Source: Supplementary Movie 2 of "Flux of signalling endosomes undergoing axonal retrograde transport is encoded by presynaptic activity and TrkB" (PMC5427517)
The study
The authors grow rat hippocampal neurons in microfluidic devices that separate nerve terminals from cell bodies, label material taken up at the terminals, and test whether presynaptic activity and the neurotrophin receptor TrkB affect its transport along axons.

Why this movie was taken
It shows the stimulated condition; a companion movie shows resting neurons (low K+). Neurons at 14-17 days in vitro received a 5 min pulse of high K+ buffer (56 mM KCl, depolarizing), with fluorescent cholera toxin subunit-B (CTB, an endocytic tracer; magenta) added to the terminal chamber only. They were washed, returned to growth medium for about 2 h, then imaged live by confocal microscopy. The view is a single panel: one channel containing a bundle of axons, in the part of the device near the cell body chamber. The grey image appears to be transmitted light. The printed clock runs from 0.00 to 94.81 s over 500 frames, about 0.19 s apart. The length of the scale bar is not stated for the movie, and no label says which end faces the cell bodies.

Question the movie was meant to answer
After stimulation of the terminals, how many CTB-labelled carriers are seen in the axons, and do they move, in which direction, how fast and how steadily?

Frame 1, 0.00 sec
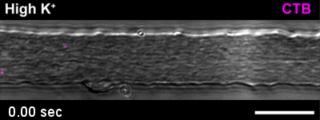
A bundle of hippocampal axons fills this microchannel, packed lengthwise as fine parallel fibres between the walls, close to the chamber that holds their cell bodies. Each axon must link distant terminals to its soma, and in axons generally it does so along microtubules whose plus ends point toward the terminals: dynein hauls endosomes and autophagosomes back to the soma, while kinesins carry cargo outward. CTB binds gangliosides, chiefly GM1, on the plasma membrane and is internalised with it. Because CTB was offered only to the terminals, labelled carriers this far up the axon most likely formed there and travelled retrogradely. Depolarisation with high K+ opens presynaptic calcium channels, driving vesicle fusion and then compensatory endocytosis; the experiment asks whether that burst of activity also sends more carriers, perhaps TrkB signalling endosomes, toward the soma.

About 2 h after the pulse, some cargo has already come this far: two discrete CTB puncta lie within the bundle, far enough apart across its width that they are probably in different axons. The rest of the bundle shows no visible CTB, so the tracer is in compact organelles rather than spread along the axonal membrane. A single frame cannot show whether either carrier is moving, or which way the soma lies.

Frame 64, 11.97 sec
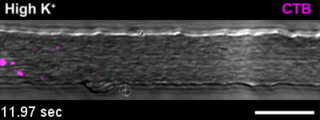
Stimulated terminals are now delivering CTB carriers up several axons, mostly in one direction. About five bright carriers and several faint ones occupy the bundle, against two at the start. They enter from one end and advance along the fibres, some following one another along nearly the same path near the channel wall. Spacing between them changes as some move quickly and others creep, consistent with motor-driven runs broken by pauses: one of the two initial carriers ran about 0.7 channel width in 2 s, then stayed parked for about 5 s. A large, bright carrier now sits at the entry end; it may be a multivesicular body, an autophagosome or several carriers too close to resolve.

Several carriers run the opposite way. The brightest enters at the far end at about 4 s, crosses nearly a channel width every 2 s and is no longer identifiable after about 11 s, perhaps dimmed or out of focus. A fainter one runs at a similar pace nearer the wall, and another enters at about 6 s and moves more slowly. If the majority flow is dynein-driven and retrograde, somata lie ahead of it and these are probably kinesin-driven; endosomes in other hippocampal axons move both ways with a strong retrograde bias (PMC6385319). That orientation remains an inference, and the resting movie is needed to credit stimulation.

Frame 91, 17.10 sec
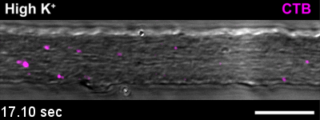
Dynein-type transport, if the majority flow is retrograde, continues in parallel axons, each carrier keeping its own pace. Another bright CTB carrier has entered and run nearly a channel width in about 4 s, while two near the wall advance steadily along one path at roughly constant spacing. The large carrier is less steady: it advances, stalls or slips slightly back between about 13.7 and 15.4 s, then resumes. Probably its motors briefly detached, opposing kinesins pulled, or it met an obstacle. A second carrier catches up during the stall, overlaps it, then is resolvable again just behind, which argues for crowding rather than fusion.

Counter-directional traffic continues alongside. One carrier that came from the far end earlier keeps creeping against the flow, and two more enter from that end after about 15.5 s: one runs evenly at about 0.4 channel width per second, the other more slowly. A focus shift near 16 s sharpens some puncta, so higher counts farther along need not all mean new arrivals.

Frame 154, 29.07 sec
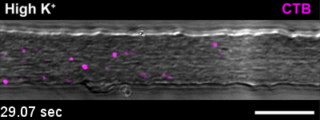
Stimulated terminals keep supplying CTB carriers, and their motors run very differently even in adjacent axons. The large carrier covered more than one channel width up to about 23.5 s, then halted, slipped back about a third of a channel width between about 24 and 26.5 s and has barely moved since. A backward displacement that long suggests opposing kinesin pulled it, rather than dynein merely letting go; this is its second such stall, so a big cargo or a tight stretch of axon may also contribute. The carrier that had overlapped it was left behind on a slightly separate path and is now closing in again, further evidence against fusion. Meanwhile, one bright carrier paused at about 24-25 s, then covered a channel width in the last 2 s, and those near the wall moved on.

Counter-directional traffic is sustained: two carriers each run against the majority for about three and a half channel widths, in different parts of the bundle. Both start at about 0.4 channel width per second and then go more slowly, with pauses, so kinesin-type transport is interrupted too. New carriers still enter with the main flow, although refocusing between 21 and 23 s inflates the apparent count.

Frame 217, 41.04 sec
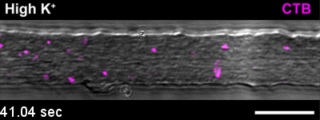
The large carrier shows that its stall was temporary: soon after 29 s it runs again and covers about two and a half channel widths by 41 s, fastest around 35-37 s. This weakens my idea that cargo size itself was the problem; a local obstacle or motor opposition now seems likelier. The carrier that was closing in falls behind, then roughly doubles its pace, as if more motors engaged. By 41 s the large carrier has drawn alongside a slower one near the wall and they overlap, probably crowding between axons.

Stimulated terminals keep supplying cargo. Three bright carriers follow one another along the wall, evenly spaced until about 39 s, when the leader pulls away, so each is driven independently. A bright cluster entering near the opposite wall resolves into two carriers; the leader outruns the other but dims, probably leaving focus. One bright carrier speeds up, pauses briefly and exits ahead.

Transport against the main flow continues. One carrier creeps back by more than a channel width in about 12 s, and two more enter from the far end at about 37 and 39.5 s, the second several times faster than the creeping one.

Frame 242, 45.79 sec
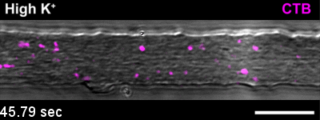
Axons are visibly running two-way traffic side by side. A CTB carrier travels against the main flow for nearly two channel widths, and around 43 s it passes a bright carrier going the other way; neither captures nor reverses the other, so they probably ride in separate axons. A fainter carrier also runs counter to the flow, speeding up, and a third creeps back over about half a channel width near the entry end. If the majority is retrograde, these are probably kinesin-driven, perhaps recycling or bidirectional organelles.

The large carrier only creeps until about 45 s, then accelerates, while its near-wall neighbour pulls clear ahead, confirming crowding rather than fusion. Of the three carriers along the wall, the middle one halts after about 42 s near a notch in the wall; the leader moves on and the follower closes in. A local obstruction is possible, but so is a pause of its motors. Near the entry end a small carrier comes to rest at about 44 s. The carrier that had dimmed brightens again as it speeds up, supporting loss of focus. More cargo keeps entering with the main flow, including one bright cluster that separates into two carriers.

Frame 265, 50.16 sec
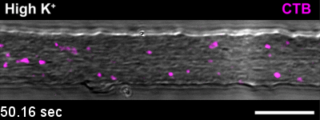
Counter-directional transport shares the bundle with the main flow without obstructing it. One CTB carrier travels against the majority for about a channel width, meeting first a slow carrier, then a bright, fast one, and pausing briefly near 49 s. Each meeting merges their signals briefly before they separate, so they probably pass in neighbouring axons or on separate microtubules. Near the entry end, another runs back from about 48 s and leaves through that end by 50.2 s, so some cargo is exported the way the rest came. The fast carrier then draws level with the slow one, and by 50 s the two overlap.

The three carriers along the wall show that the stall near the notch was temporary. The middle one resumes, fastest around 47.5-48.6 s, while its follower passes the notch without an obvious halt. This weakens the idea of a fixed obstruction and favours a motor pause, unless they occupy different axons. The large carrier also pauses for under a second, then runs on. Near the opposite wall, another barely moves until about 49.4 s, then advances abruptly, as if its motors re-engaged, while the small carrier that parked near the entry end stays put.

Terminals keep supplying cargo: a fresh cluster enters and begins separating behind a bright leader.

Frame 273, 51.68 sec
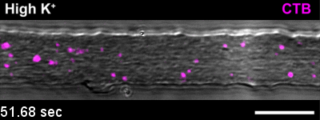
Motor-driven traffic keeps its two-way pattern, and each carrier still sets its own pace. The fast carrier that had overlapped a slower one passes it and opens a gap, covering a little over half a channel width in 1.5 s. Their meeting was therefore an overtaking, probably on separate microtubules or in neighbouring axons, rather than a fusion. A counter-directional carrier covers a similar distance almost without pause, so the minority motor, probably kinesin, can match dynein-type speeds.

Some cargo hardly advances while neighbours stream past: one carrier near the entry end and another farther along. This suggests local pauses, with motors detached, opposed or tethered, and argues against a bundle-wide change.

Among recent arrivals, an elongated CTB signal becomes one compact body as its rear part catches the front. Fusion or close overlap could explain this, and later separation would favour overlap. Just ahead, another carrier resolves into a bright and a faint part, through either separation of neighbours or fission. More cargo enters behind them.

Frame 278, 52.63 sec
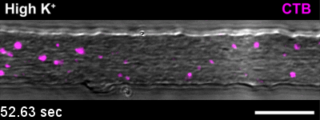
Dynein and kinesin motors, if the orientation inferred so far holds, keep driving opposite traffic side by side. One modest CTB carrier runs against the main flow for over a third of a channel width in about a second. Around 52.25 s it briefly overlaps a faint carrier moving with the flow, then continues, again suggesting separate tracks or axons.

Pauses remain local to individual carriers. Near the entry end, one small carrier stays fixed and two others barely move, while a large bright one advances about a quarter channel width. Farther along, a bright carrier only creeps as another in the bundle covers nearly a third.

The compact body that might have formed by fusion stays single, but a second is too short to decide. The faint part ahead of its neighbour largely keeps pace, so fission is not established. Another trailing signal now catches its slower leader and forms one bright spot, with the same ambiguity. Two more bright signals enter, showing that supply from the terminals continues.

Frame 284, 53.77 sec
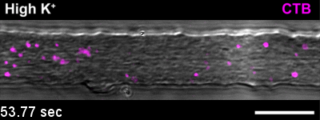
Several bright CTB bodies near the entry end prove to be composite, their parts driven at different speeds. The large one that entered recently stretches and resolves into two puncta: the leader runs on, covering over a third of a channel width in 1.1 s, while the trailer makes about half that. Just ahead, another leaves a weaker punctum almost where it was as its bright part advances. A third, farther along, widens into an irregular cluster. For these, separation favours carriers crowded in neighbouring axons, or briefly overlapping as one overtakes another, over stable fusion; fission or tubule pulling is possible but needs finer resolution. This also means earlier counts of bright spots probably underestimated carriers.

Farther along, one carrier covers about a third of a channel width while another near the wall barely moves, and the small one near the entry end remains stalled. More cargo enters behind. The counter-directional carrier keeps going for about another third of a channel width, fading as it goes, and by about 53.2 s is lost in the irregular cluster, so where it ends cannot be seen.

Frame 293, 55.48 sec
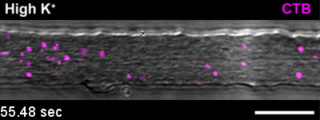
Motors are switching on and off carrier by carrier, even though the bundle shares one environment. Along the middle and far part of the channel, one CTB carrier runs until about 54.5 s and then nearly stops, just as another that had been almost still sets off; a third leaves its pause near 55 s, and the large bright carrier only begins to creep forward about then. Another speeds up, covering about 0.6-0.7 channel width. Independent dynein re-engagement, or release from a tether, fits better than any shared signal.

Near the entry end, the carrier that had been trailing in a merged bright cluster emerges ahead of its stalled partner, so that was overtaking. The irregular cluster also resolves: its front part advances while a dim part stays behind, again favouring overlap over fusion. A steady carrier passes a parked one likewise. More cargo enters, including an elongated signal that may be tubular or smeared by motion. At the far end a faint carrier runs against the flow for about a quarter channel width, crossing the bright accelerating carrier near 54.8 s without disturbing it.

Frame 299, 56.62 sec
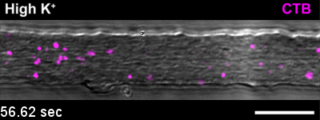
Motors keep working independently near the entry end, and counter-directional traffic probably reappears there. A faint CTB cluster splits: one part advances into the gap between two parked carriers, while the other appears to move steadily back for about a fifth of a channel width, meeting a bright carrier coming the other way. Their signals overlap by 56.62 s. If the majority is retrograde, the backward part is probably kinesin-driven; bidirectional pulling on one tubular organelle is less likely but not excluded.

A small stalled carrier nearby is passed by one neighbour, then overlapped by a second, brighter one. It stays put throughout, so it is probably paused or tethered in a different axon or on another track.

The elongated signal at the entry rounds into a compact punctum while moving slowly, which weakens motion smear and a stable tubule as explanations. Farther along, the large carrier's creep has become a steady run covering about a fifth of a channel width, while another carrier runs briefly and then slows.

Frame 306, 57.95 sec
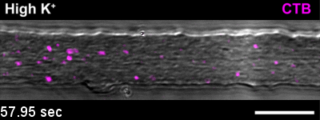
Opposing motors, probably dynein for the main flow and kinesin against it, continue to move CTB carriers past each other. From one bright cluster near the entry end, a punctum emerges after about 57.2 s and backs away by roughly a third of a channel width, while another part advances and a third barely moves. This is plausibly the backward-moving carrier that had overlapped a bright one, which would favour passing over a bidirectionally pulled tubule, but identity through the overlap is uncertain.

Nearby, a large bright carrier runs forward and uncovers the small stalled carrier it had been hiding, then closes on a slower neighbour. The stalled one has not moved since about 44 s, while at least three carriers passed close by, so it is probably anchored or without engaged motors rather than blocked. Other pauses end separately: a small carrier beside a parked one sets off near 57.6 s, and one near the wall restarts around 57.3 s. Others run steadily, covering about 0.3 channel width, while one farther along scarcely moves. The large carrier seen from early on leaves the field ahead, presumably somaward, despite its earlier hesitation.

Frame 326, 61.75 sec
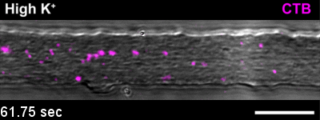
Stimulated terminals now feed a procession of CTB carriers along the middle fibres. Near the entry end, two bright bodies side by side merge into one irregular mass by about 59.3-59.9 s, then spread into a chain of at least three puncta by 61.75 s. That is crowding in adjacent axons or on neighbouring tracks rather than stable fusion, although their close contacts also leave room for a stretched, tubular organelle. Ahead of them, two carriers keep their order while advancing about 0.7-0.8 channel width, one after a pause of under a second.

The large carrier near the wall advances about 0.6 channel width without a clear stop, so size alone does not prevent processive transport. Farther along, one carrier stays almost fixed until about 61.2 s, then moves, while another runs steadily past nearby. A bright carrier reaches the small stalled carrier and slows; its signal then fades, probably because it left focus, and the stalled one remains. New bright cargo enters from about 60 s.

Two carriers move against the flow. The punctum that backed out of the entry cluster continues to the entry end and leaves at about 58.9 s. Farther along, a faint one separates from the fixed carrier at about 58.5-59 s and creeps back about 0.3 channel width.

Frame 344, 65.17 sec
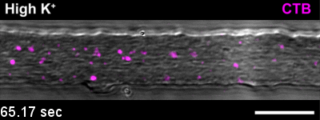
Each CTB carrier keeps its own motor state, and the chain along the middle fibres breaks up accordingly. Its rear body almost stops and dims, while a fainter carrier emerges from it, catches a brighter neighbour at 63.5-64 s and pulls ahead at about twice its speed. That is overtaking, and it weakens the idea of one stretched tubule. The chain's bright leader lengthens near 64.6 s, then becomes dim separate puncta; overlapping carriers leaving focus is likelier than fission.

Near the wall, a doublet splits: one carrier parks, while the other runs, pauses at about 63.5-64.6 s and resumes. The large carrier slows near the wall notch, then accelerates past it, so a mild local constraint there becomes plausible again, though motor pausing would look the same.

Farther along, one carrier covers about 1.3 channel widths and another gradually speeds up. A faint one probably moves against the flow until 63.5 s. The entry mass resolves into two, with another bright carrier following, so terminal-derived supply continues.

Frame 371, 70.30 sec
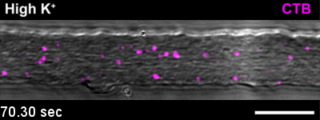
Dynein-type motors, if the main flow is retrograde, keep stopping and starting carrier by carrier, so crowded CTB cargo repeatedly overtakes. In the middle fibres, two carriers run until about 68.6 s and then almost stop. A bright one behind keeps moving, apparently merges with the first around 69.5 s, leaves it in place and reaches the second by 70.30 s. Successive passing of parked cargo fits this sequence better than fusion, though identity through the overlap is inferred.

Near the entry end, another bright carrier reaches a small parked one, and the two are partly resolved again. Farther along, a bright carrier passes a fainter one moving the same way.

The large carrier near the wall covers about 1.3 channel widths without a visible stop, fastest at the end, showing again that brightness or apparent size does not preclude sustained transport. Two carriers ahead of it slow after about 67 s, without halting. New cargo enters near the wall at about 69.5 s, so supply continues. A faint carrier runs against the flow near the opposite wall for nearly two channel widths, until about 69 s, at about 0.4-0.5 channel width per second, so probable kinesin-driven traffic persists where bright cargo makes it easy to miss.

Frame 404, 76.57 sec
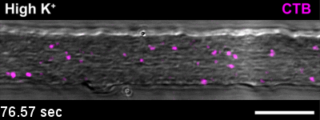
Individual CTB carriers keep changing motor state within the main, probably dynein-driven flow. The large carrier near the wall slows progressively: it still covers about a channel width, but by 76.57 s its speed has fallen to roughly a quarter of what it was at 70-71 s. That looks more like growing drag or motor opposition than sudden detachment. Meanwhile, a dim mid-channel carrier more than doubles its speed from about 73 s while brightening, probably as it comes into focus, and draws level with two slowing carriers. Farther along, another runs steadily for about 1.5 channel widths.

In the upper entry region, one carrier reaches the long-parked punctum, then slips back about a tenth of a channel width after 73 s; brief kinesin pulling or tether recoil could explain this. Another nearby stalls until about 75.6 s.

The mid-channel overlap separates, but two rear carriers give way to dim, curved streaks, then small puncta. Defocus or crossing fibres is likeliest; tubulation remains possible. Terminal-derived cargo still enters along the wall. One carrier runs against the flow for about a channel width from about 71.6 s, at roughly 0.2 channel width per second; it may be the faint one that ran back in the previous interval, now slower.

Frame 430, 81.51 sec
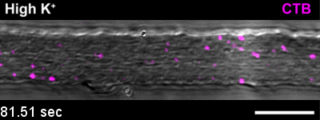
Opposing motors keep moving CTB cargo both ways. Along the wall opposite the notch, a bright carrier enters from the far end at about 77.5 s and runs against the main flow for nearly two channel widths by 81.5 s. It holds nearly constant speed, about half a channel width per second, and probably merges briefly, around 80.75 s, with a bright carrier heading the usual way. Both then separate and continue, so they probably use different microtubules or axons. Such an even run suits sustained kinesin-driven transport, if the majority is retrograde. The slower counter-directional carrier seen earlier continues for more than a channel width, past the parked punctum and almost to the entry end.

The large carrier near the notched wall almost stops at 78.3-79 s, then accelerates, covering about 0.6 channel width by 81.51 s. Steadily growing drag, which I suggested earlier, is therefore less likely than temporary motor opposition or a passing obstacle.

In the middle fibres, one carrier catches a nearly parked one by 79 s. They then advance together as an elongated, two-lobed body, perhaps crowded neighbours or tethered organelles. New cargo enters at about 79 s and runs steadily, so supply from the terminals continues.

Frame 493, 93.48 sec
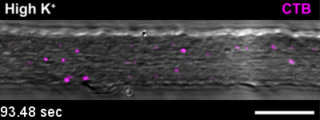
The main flow, probably dynein-driven, clears several slow carriers toward the somata, and their earlier stalls prove reversible. The large carrier near the notched wall is almost parked from about 82 to 87 s, then covers well over a channel width in about 4.5 s and leaves ahead. One parked near the opposite wall at much the same distance along the channel restarts at about 85 s and also exits. The two-lobed body separates by 83.6-85.5 s, so it was probably crowded neighbours, not tethered organelles.

Nearer the entry, two bright carriers along the wall slow almost together, barely moving at 87-89 s, then both speed up. A shared local constraint or a common axon is possible, but one smaller carrier runs past both at about 83-85 s and another later catches the rear one, so any constraint does not hold all cargo there. An elongated body alongside splits into two puncta moving at different speeds.

In the middle fibres, one carrier covers about 1.6 channel widths at nearly constant speed, while the small one that passed the pair runs almost three. Cargo still enters, though the far half ends with fewer bright carriers, so delivery is uneven. The earlier bright counter-directional carrier is lost by about 82.5 s, but another runs back about half a channel width at that time.

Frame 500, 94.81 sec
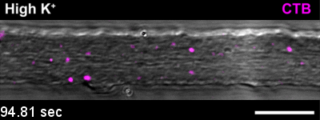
The stimulated axons end the movie as they have run throughout: CTB carriers move mostly one way, probably hauled somaward by dynein, with each motor set behaving independently. Two bright carriers along the notched wall barely advance, less than a tenth of a channel width, although a smaller one leaves the rear carrier and crosses to the front one by about 94.2 s. The pair now reads as one enlarged body; overlap is likelier than fusion given earlier separations. The front carrier is beside the notch, but carriers have paused just as readily elsewhere along this wall, so motor pausing explains this as well as a local constraint. The small carrier that parked nearer the opposite wall at about 44 s is still there, dimmer.

Elsewhere, two carriers each cover about a third of a channel width, and another, nearly still until 93.9 s, then moves off. A bright signal appears at the entry edge by the opposite wall from 94.4 s, probably fresh cargo. A faint carrier near the far end probably moves back about a quarter channel width.

About seven to ten bright carriers and several faint ones remain, against two at the start. Part of that rise reflects focus, and only the resting movie can attribute it to stimulation.

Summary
CTB taken up at stimulated terminals reaches this somatic-side stretch of axon about 2 h later inside compact organelles. They move mostly one way, probably as endosomes or autophagosomes hauled somaward by dynein. The soma end is not marked here, but the resting movie's main flow heads for a visible channel mouth and the authors title both movies retrograde flux. At 0 s only two puncta are visible. Carriers then enter repeatedly, crowding the entry half at about 45-65 s, and about seven to ten bright ones remain at 94.81 s. Each sets its own pace. The large carrier seen early halts at about 23.5-29 s, slipping back a third of a channel width, then resumes and leaves by about 58 s. A later large one passes the notch near 65 s, nearly stops at 78-79 s, parks at about 82-87 s and exits near 92 s. These stalls were reversible, but one small carrier that parked at about 44 s never moved again. Most bright bodies that merged later separated, favouring overtaking in neighbouring axons or on separate tracks over fusion. A minority of carriers, probably kinesin-driven, runs against the flow in almost every part of the movie from about 4 s onward.

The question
The movie answers largely. Bright carriers rise from two at 0.00 s to roughly ten to twenty at 45-65 s, then fall to about seven to ten. Over the 95 s, about 25-33 carriers are tracked across any one point with the main flow, against about one to four the other way; faint counter-directional ones are undercounted. Most travel from the entry end toward the other, presumably retrograde. While advancing they cover typically about 0.15 channel width per second and rarely more than 0.35; counter-directional runs range from about 0.1 to 0.5. Absolute speed needs the scale bar length. Carriers are nearly still about a quarter of the time, and slip back occasionally. In the resting movie, tracked the same way, only about 2-12 cross any one point, with none tracked backward and more label stationary. That agrees with stimulation raising flux, but it is one field of each, with different focus and brightness.

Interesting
First, at least a dozen CTB runs go against the main flow, two of them for about three and a half channel widths. Endosomes in other hippocampal axons also move both ways with a retrograde bias (PMC6385319). These could be organelles that reversed nearer the soma, or cargo re-exported outward. I am confident of the motion, but not of its origin. Kymographs over a longer field, with kinesin-1 inhibition and Rab11 or Rab7 labels, would help.

Second, pauses do not single out the wall notch: carriers near that wall are slow there no more often than elsewhere along it. Stops are instead scattered, and one carrier stays parked for 50 s while others stream past. Anchoring or disengaged motors fit this better than a blocked axon, though axon calibre can affect transport (PMC7563147). My confidence is moderate. Mapping pause positions across many channels and imaging axon calibre or microtubules would test it.

Third, cargo arrives in clusters, with the busiest period near 45-65 s. Terminals might release carriers in bursts, or several axons might coincide by chance. My confidence is low to moderate, because focus changes affect visibility. Longer recordings at fixed focus, sparsely labelled axons and comparison of arrival intervals with a random model would distinguish these.

